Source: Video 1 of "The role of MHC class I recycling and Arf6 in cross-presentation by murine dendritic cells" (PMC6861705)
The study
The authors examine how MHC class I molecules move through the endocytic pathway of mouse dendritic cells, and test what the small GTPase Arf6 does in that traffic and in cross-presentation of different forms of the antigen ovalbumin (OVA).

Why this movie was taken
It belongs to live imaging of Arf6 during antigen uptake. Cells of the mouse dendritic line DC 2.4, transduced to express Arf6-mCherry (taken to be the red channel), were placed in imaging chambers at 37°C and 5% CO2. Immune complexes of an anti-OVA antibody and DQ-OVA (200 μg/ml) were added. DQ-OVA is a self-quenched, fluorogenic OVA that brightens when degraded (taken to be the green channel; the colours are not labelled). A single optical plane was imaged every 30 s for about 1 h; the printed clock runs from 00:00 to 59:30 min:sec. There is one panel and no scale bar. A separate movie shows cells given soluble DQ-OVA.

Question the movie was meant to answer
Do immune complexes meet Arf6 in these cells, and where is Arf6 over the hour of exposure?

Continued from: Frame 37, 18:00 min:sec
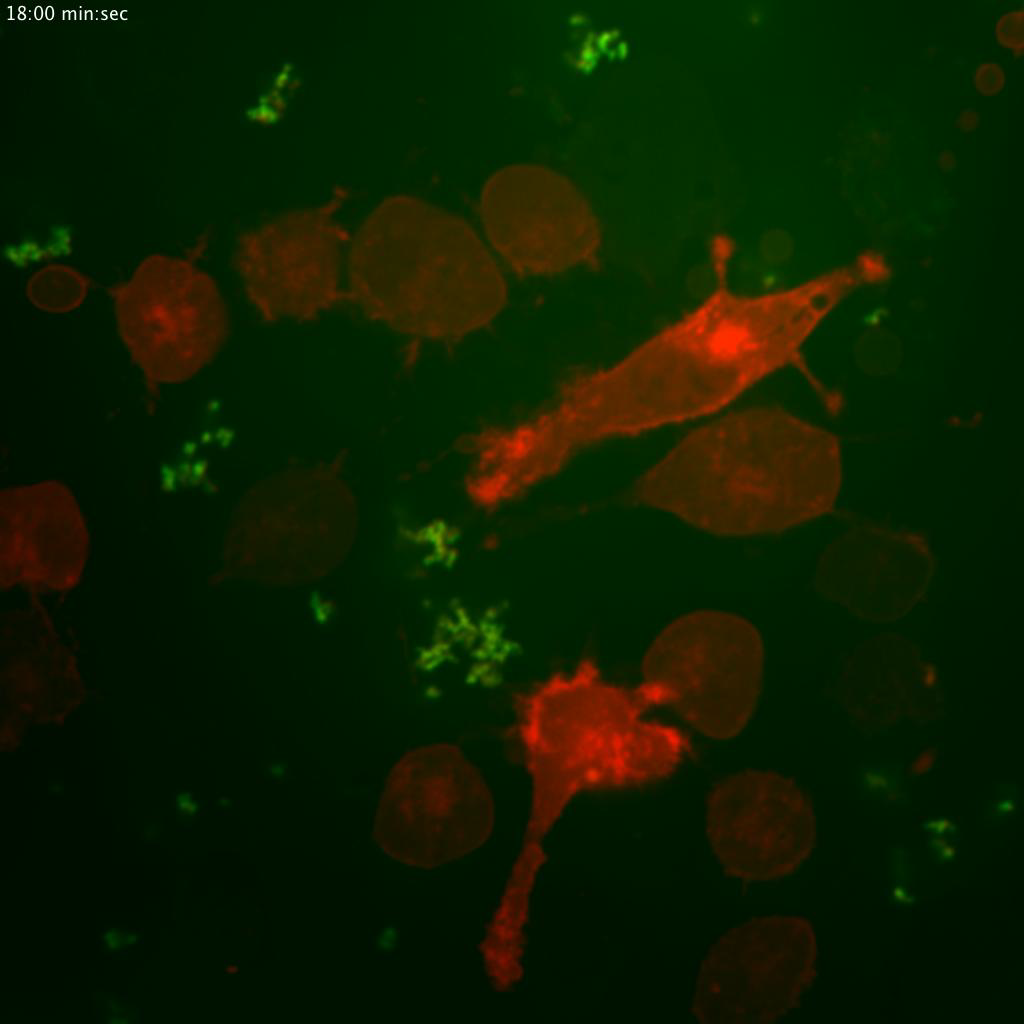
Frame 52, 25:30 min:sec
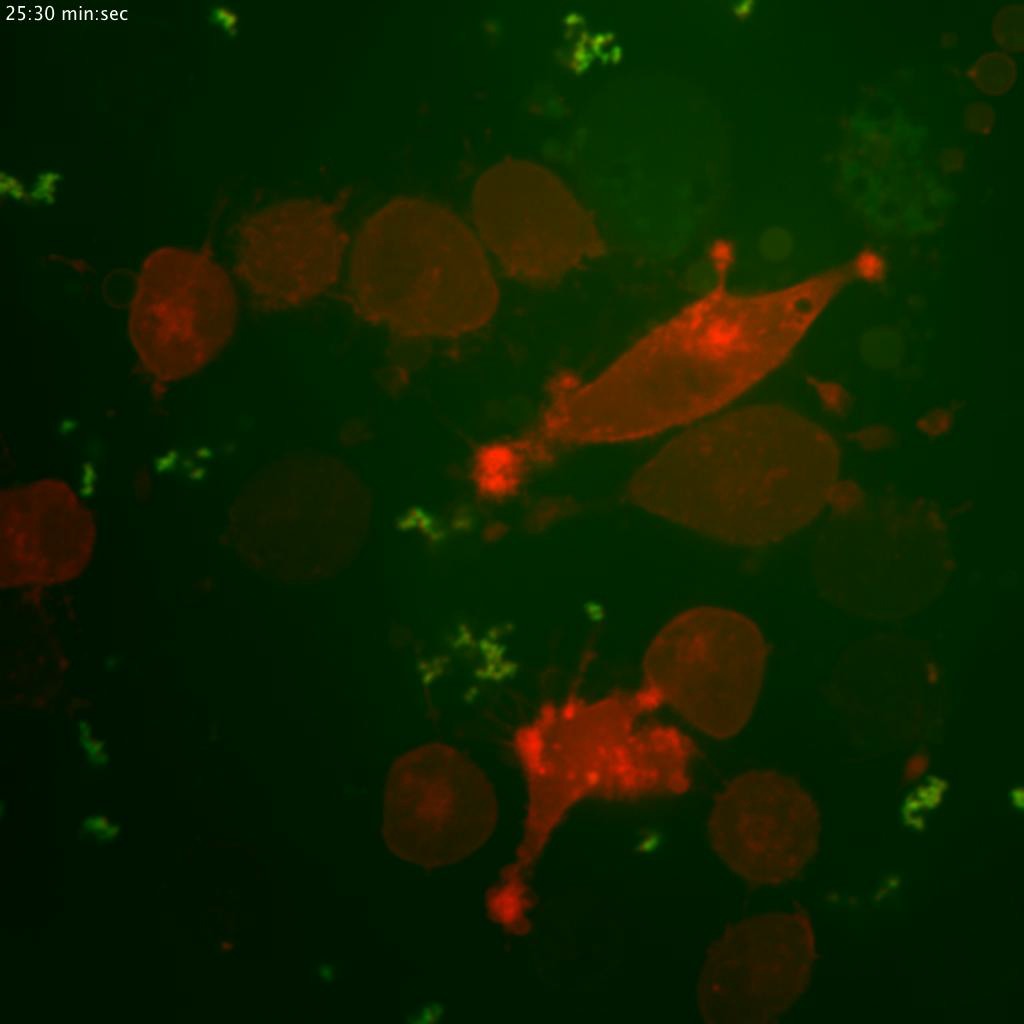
The two ruptured dendritic cells fill with antigen signal. Between about 18:00 and 25:30 their DQ-OVA-channel signal rises above that of the medium, evenly in one cell and mottled around dark vacuoles in the other, while their Arf6-mCherry stays almost absent. No spots come first, so entry through a breached membrane, followed by binding or cleavage inside, fits better than endocytosis and digestion; autofluorescence of dying cells remains possible.

The most Arf6-rich cells pull in, or arch out of the plane. The highly expressing cell's ruffled front condenses by 22:00 into an Arf6-mCherry-bright knob on a thinning neck, so the re-extension I suggested has not lasted. Its flank process loses its visible stalk, leaving an isolated tip. The neighbour below it broadens and dims, as swelling would produce. The spiky cell shortens its long process into a bulb, and its antigen-facing folds recede, leaving fine spikes from 22:00; these may be retraction fibres or filopodia. By 25:30 one ends just short of a small DQ-OVA spot, but contact is not shown.

The clump near the knob grows until 23:00, then shrinks, and the main cluster thins by 25:30. Neither bright cell gains DQ-OVA spots, so dispersal or defocus fits better than uptake.

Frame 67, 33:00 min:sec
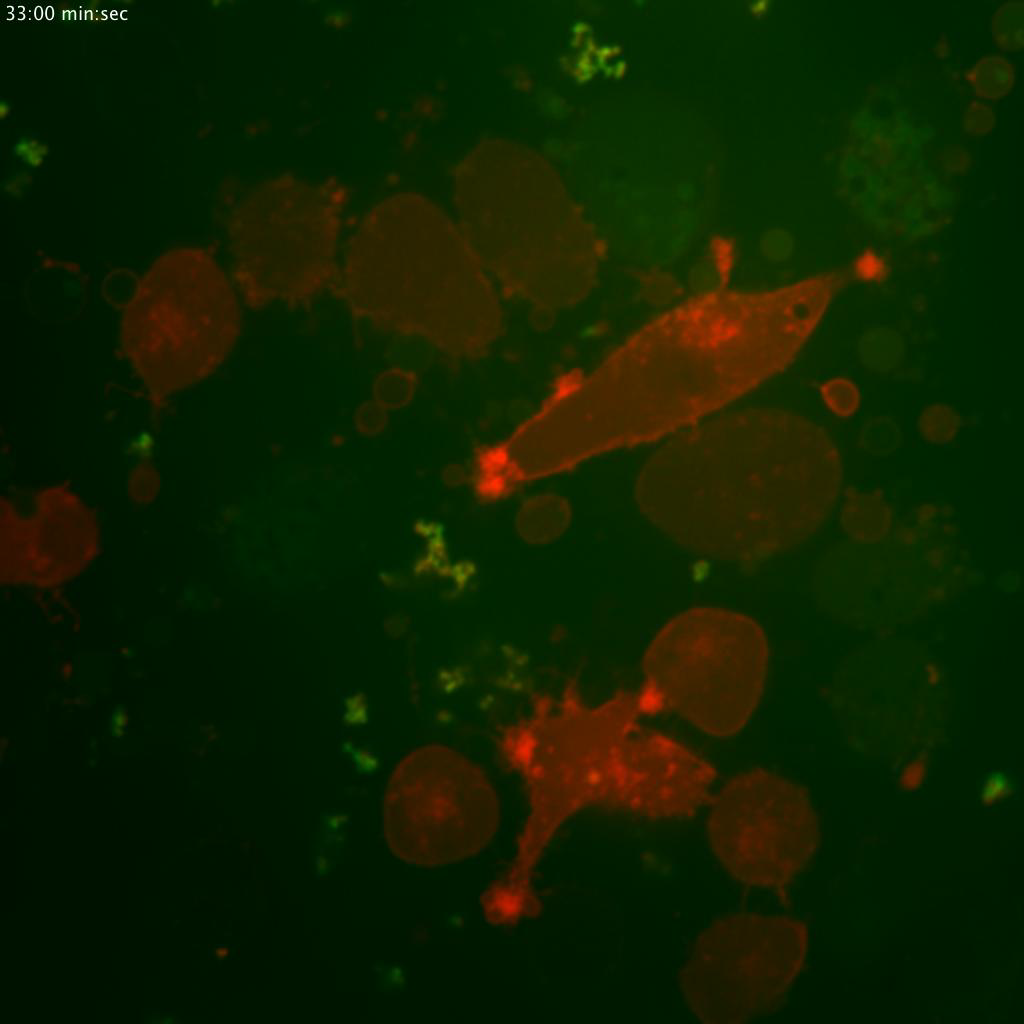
A third dendritic cell bursts. The faint cell between the highly expressing and far-left cells rounds up, then loses its Arf6-mCherry between 27:00 and 27:30, a single frame step. Its footprint stays in place and gains mottled DQ-OVA signal by 33:00. Two faint cells on the opposite side also gain diffuse DQ-OVA signal, so leakage is spreading.

Several cells broaden and lose central Arf6 patches while their signal falls by about a fifth to two fifths, whereas cells next to the spiky cell stay as bright or brighten. Swelling that dilutes Arf6, or early leakage, explains this better than a field-wide focus shift or bleaching; in other cells, swelling precedes necrotic permeabilisation (PMC10657445). The highly expressing cell joins them: its body fills the thinned neck to a smooth outline reaching the stationary knob by 29:00, and its patch loosens into spots. The front was therefore not steadily withdrawing, as I suggested, and the knob is probably anchored.

Ragged Arf6-bearing pieces round into smooth rings, probably resealed fragments or blebs. The spiky cell shortens its spikes and widens; the DQ-OVA spot near one drifts off uncaptured. The far-left cell opens a notch resembling an endocytic cup, but holding no visible DQ-OVA.

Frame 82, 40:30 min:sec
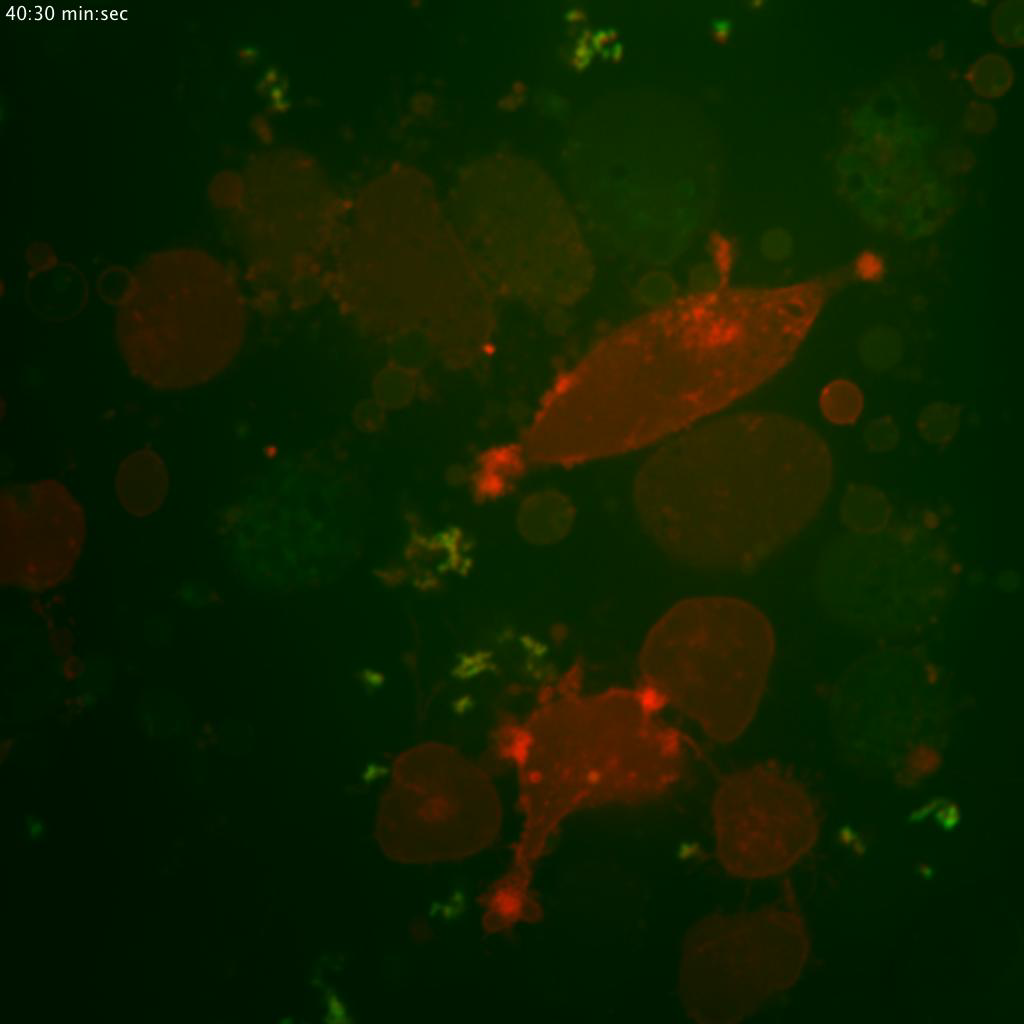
Leakage reaches the row of dendritic cells beside the highly expressing one. The row cell nearest it fills evenly with DQ-OVA signal between about 34:00 and 38:00, and another begins to by 40:30, with no bright spots first. That fits entry through a failing membrane better than uptake. The leftmost cell loses its tail, rounds up and dims in Arf6-mCherry by about 40%, with its patch breaking up, yet gains no clear DQ-OVA signal; swelling or Arf6 loss therefore seems to precede antigen entry.

The spiky cell withdraws its far side while holding its other attachments, leaving a thin Arf6 thread toward the neighbour by 38:00, probably a retraction fibre. The mixed-signal spot in its cytoplasm has sat at the base of the long process since the first haze, before any clump arrived, so a pre-existing Arf6-rich or autofluorescent body is likelier than newly captured antigen.

A DQ-OVA clump stays beside the round neighbour from about 34:00, the longest such association yet. An Arf6-lined fold indents that edge by 40:30; it could begin engulfment, but no antigen is seen within it. The highly expressing cell draws its body back from the stationary knob, and the far-left cell's notch closes without visible DQ-OVA.

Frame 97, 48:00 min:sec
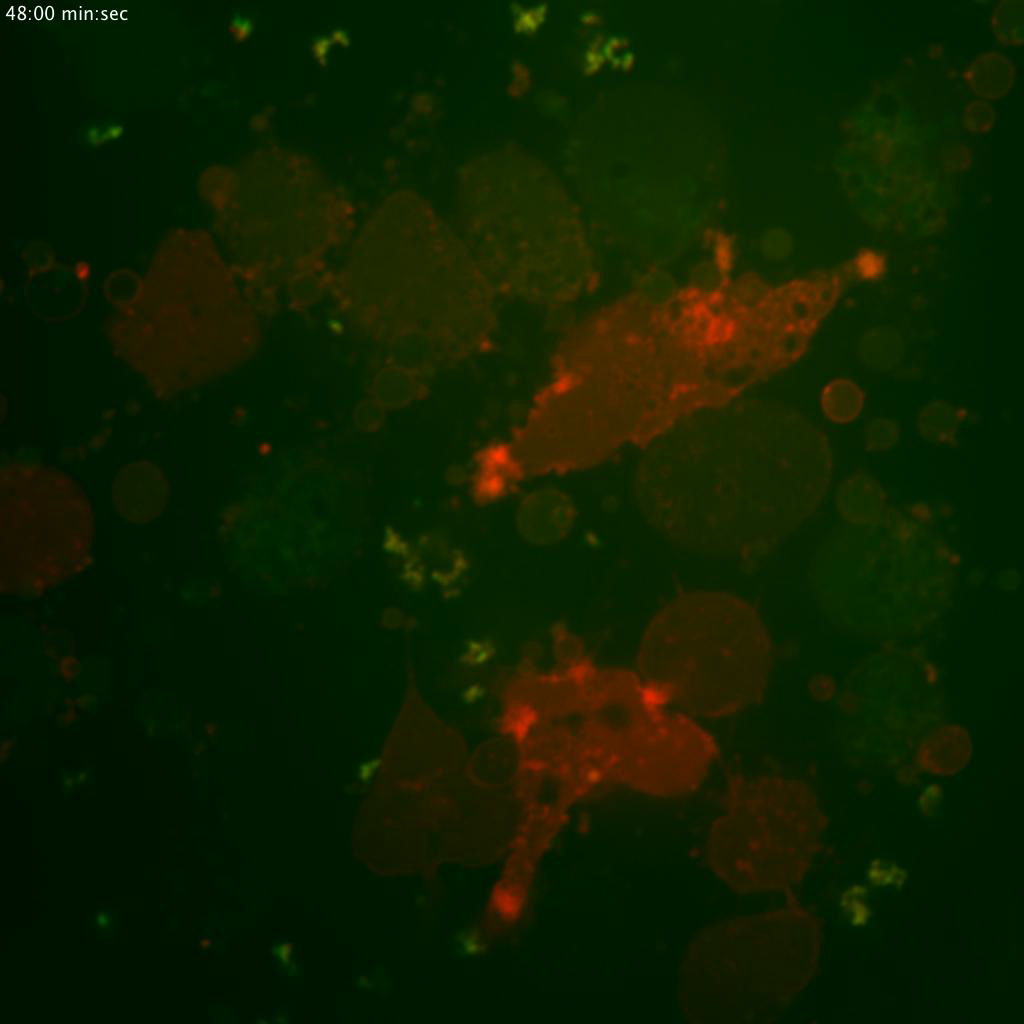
Several dendritic cells now swell and leak. The spiky cell holds its shape until about 44:00, and by 45:30 a smooth, broad lobe with few vesicles fills the side it had withdrawn, resembling a bleb or swelling more than a ruffling advance. The cell beside the highly expressing one, already gaining DQ-OVA signal, loses more than a third of its Arf6-mCherry between 45:30 and 48:00 while keeping its outline, as leakage would produce. The round neighbour's pointed edge reaches up along a fine thread by 48:00 and its Arf6 keeps fading.

The highly expressing cell gains many round, Arf6-lined vacuoles near its persisting central patch. These may be macropinosomes or swollen endosomes, and they appear as its cytoplasm begins to gain diffuse DQ-OVA signal. Its Arf6 does not rise at the same time, so bleed-through cannot account for that gain; none of the vacuoles contains visible DQ-OVA. The spiky cell's larger dark areas could be vacuoles or gaps under the cell.

The round neighbour's fold vanished without enclosing antigen, which weakens my engulfment suggestion, although a DQ-OVA clump remains at its edge. The clump between the two Arf6-rich cells nearly disappears at 44:00 and returns by 45:30, confirming that disappearance does not mean uptake.

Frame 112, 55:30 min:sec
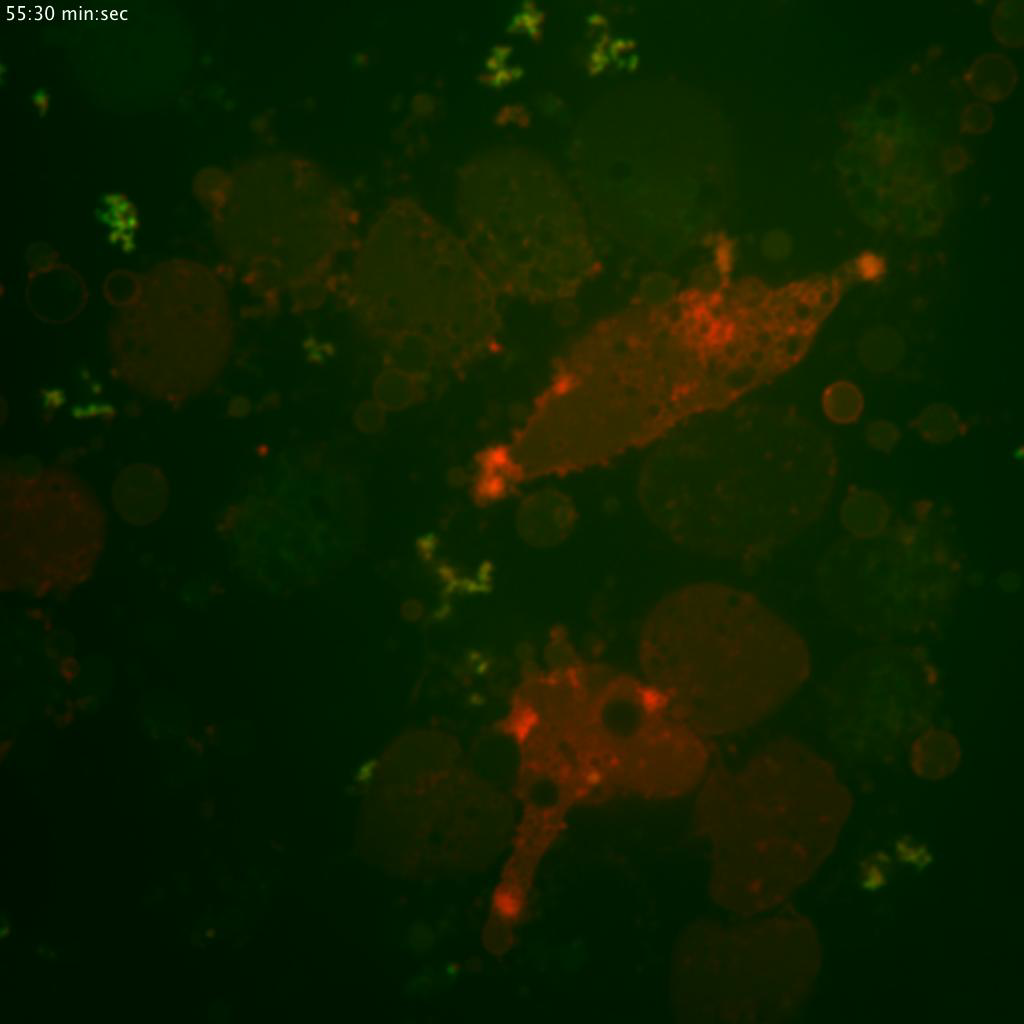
The dendritic cells swell and reshape one after another. The pointed cell loses its tip and rounds by about 52:00 as its Arf6-mCherry fades and diffuse DQ-OVA signal fills it, so its membrane has probably failed. The angular leftmost cell draws in its corners, puts out a brief process at 49:00, is smooth and round by 50:30, and then also gains DQ-OVA signal. The spiky cell's other two neighbours broaden abruptly, one by 52:00 and the other by 54:00, with little DQ-OVA gain yet. Because these changes are staggered and leave sharp outlines, local swelling, adhesion loss and contraction explain them better than a single focus shift.

The spiky cell's irregular dark areas resolve into two sharp, round spaces that exclude Arf6. This favours fluid-filled vacuoles over gaps under the cell, but neither contains visible DQ-OVA. The highly expressing cell barely changes in outline, keeping its central Arf6 patch, vacuoles and anchored knob, while its diffuse DQ-OVA signal keeps rising.

A DQ-OVA clump still sits at the pointed cell's edge about 20 minutes after arriving, so contact is not leading to visible uptake even as that cell fills evenly. Signal throughout a cell therefore cannot be taken as antigen meeting Arf6 in endosomes.

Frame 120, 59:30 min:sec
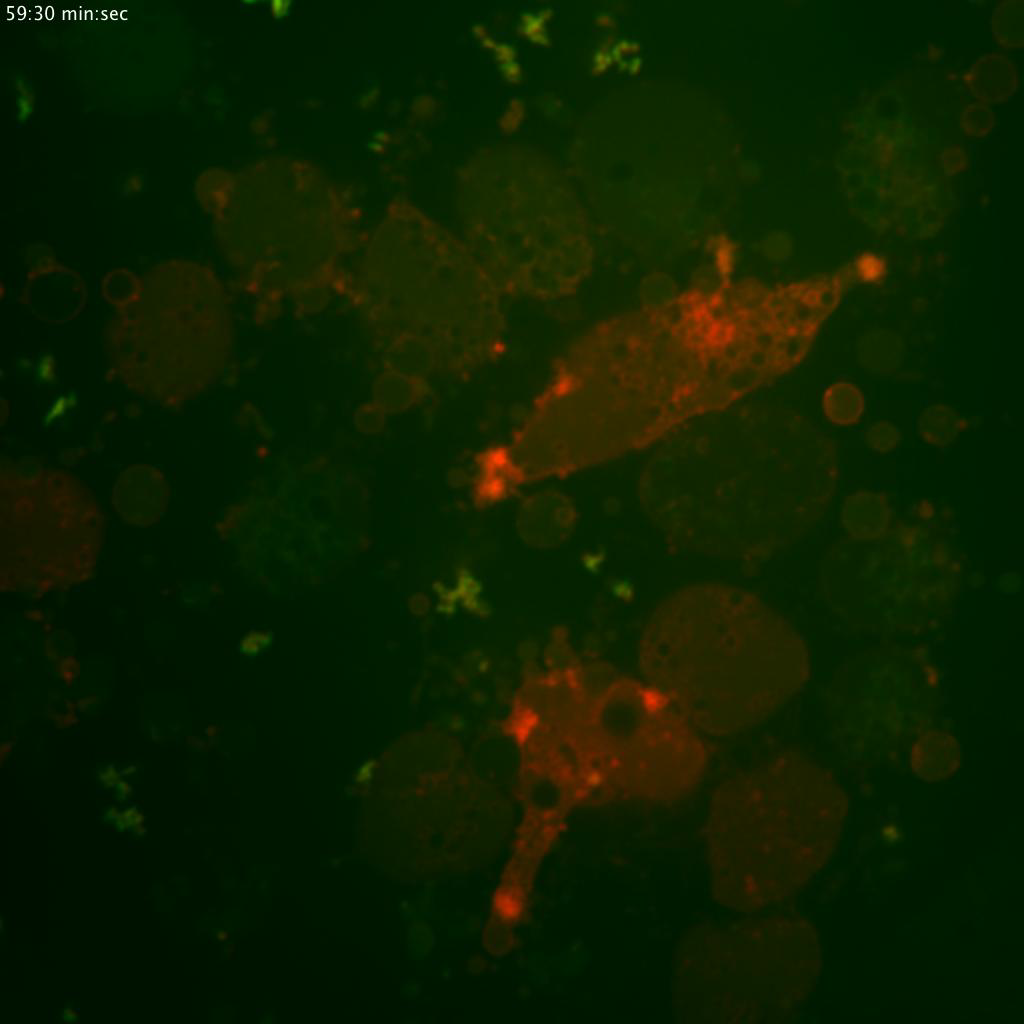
The dendritic cells end the hour nearly still, and this is probably failure more than rest. Most cells are now at least as bright in DQ-OVA as the medium they first excluded, with a diffuse or mottled signal, faded Arf6-mCherry and scattered vacuoles. That pattern fits leaky membranes. The spiky cell holds its outline, Arf6-rich edges and two round vacuoles. Its lower-right neighbour draws in the side facing it, probably by local detachment and contraction. The highly expressing cell keeps its central Arf6 patch, vacuoles and knob, although its cytoplasm has gained DQ-OVA signal too.

Antigen clumps stay outside and keep moving: one near the leftmost cells turns and fades away by 59:30, while the cluster between the two Arf6-rich cells changes shape repeatedly, so it is loosely tethered at most. Slower clumps overlap in both channels while drifting ones look split, as if they moved between exposures; this favours bleed-through over attached debris.

The clump at the once-pointed cell's edge remains uningested after about 25 minutes. In this plane no vesicle clearly joins antigen with Arf6; the spiky cell's mixed-signal spot dates from the first antigen frame and is weak evidence. Uptake elsewhere, or of quenched antigen, remains possible.

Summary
Dendritic cells bind antibody-coated antigen through Fcγ receptors, engulf it and degrade it. Arf6 supports this in other phagocytes, where it is active at the cup's leading edge within about two minutes (PMC6539230). Here Arf6-mCherry marks edges, ruffles, cytoplasm and central patches at 00:00. DQ-OVA haze appears at 02:00, with cells excluding it, and clumps arrive by 03:30. Most clumps drift or stay outside cells, shining without evident digestion. The two brightest cells extend and retract without a clear preference for antigen.

From about 15:30 the main event is cell failure. Two faint cells lose Arf6 by 17:00 and then fill with DQ-OVA signal; a third bursts between 27:00 and 27:30. Others broaden, lose central patches and dim, then fill diffusely: the row cells from about 34:00, the highly expressing cell from about 45:00. By 59:30 most cells are at least as bright in DQ-OVA as the medium, and many are vacuolated. Diffuse signal is therefore probably leakage, not cross-presentation traffic. The cause is not shown.

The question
The movie answers this partly. It shows where Arf6 is: edges, ruffles and central patches while cells look healthy, until about 20:00, then bright knobs, vacuole-rich cytoplasm and one persistent patch. It does not clearly show complexes meeting Arf6. Clumps lie beside cells without evident entry, one for about 25 minutes. The spiky cell's mixed-signal spot is present from 02:00, before clumps arrive, so it is poor evidence of uptake. Extracellular clumps also appear in both channels, so overlap alone proves nothing. Absence of spots is not blindness: in the study's soluble DQ-OVA movie, dozens of spots lie within Arf6-bearing cells from its first frame, 20 min after addition, and another movie of pulsed complexes shows spots at cell edges. Their exposures differ, so weak, quenched or out-of-plane antigen could still be missed here.

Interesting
1. Arf6 concentrates in knobs that barely move from about 25:30 to 59:30 while the cell body shifts and swells. They may be adhesions or stacked membrane holding the cell. I am fairly sure of their stability, unsure of their nature. Test with paxillin and a membrane marker, using TIRF.

2. Cells fail one by one: swelling and Arf6 loss come first in several, DQ-OVA entry follows, and Arf6-bearing rings, probably blebs, multiply. I am confident of the sequence, not of the cause, which could be light, handling or the added complexes. Compare antigen-free, low-light and untransduced cells with a viability dye and a fluorescent dextran that healthy cells exclude from the cytosol.

3. Cells with little Arf6-mCherry leak first, and the two brightest fill late or little. High Arf6 might mark healthier cells, or position in the field and weak labelling might explain it. My confidence is low. Measure time of dye entry against Arf6 level across many fields, with single-colour controls and Arf6 knockdown.

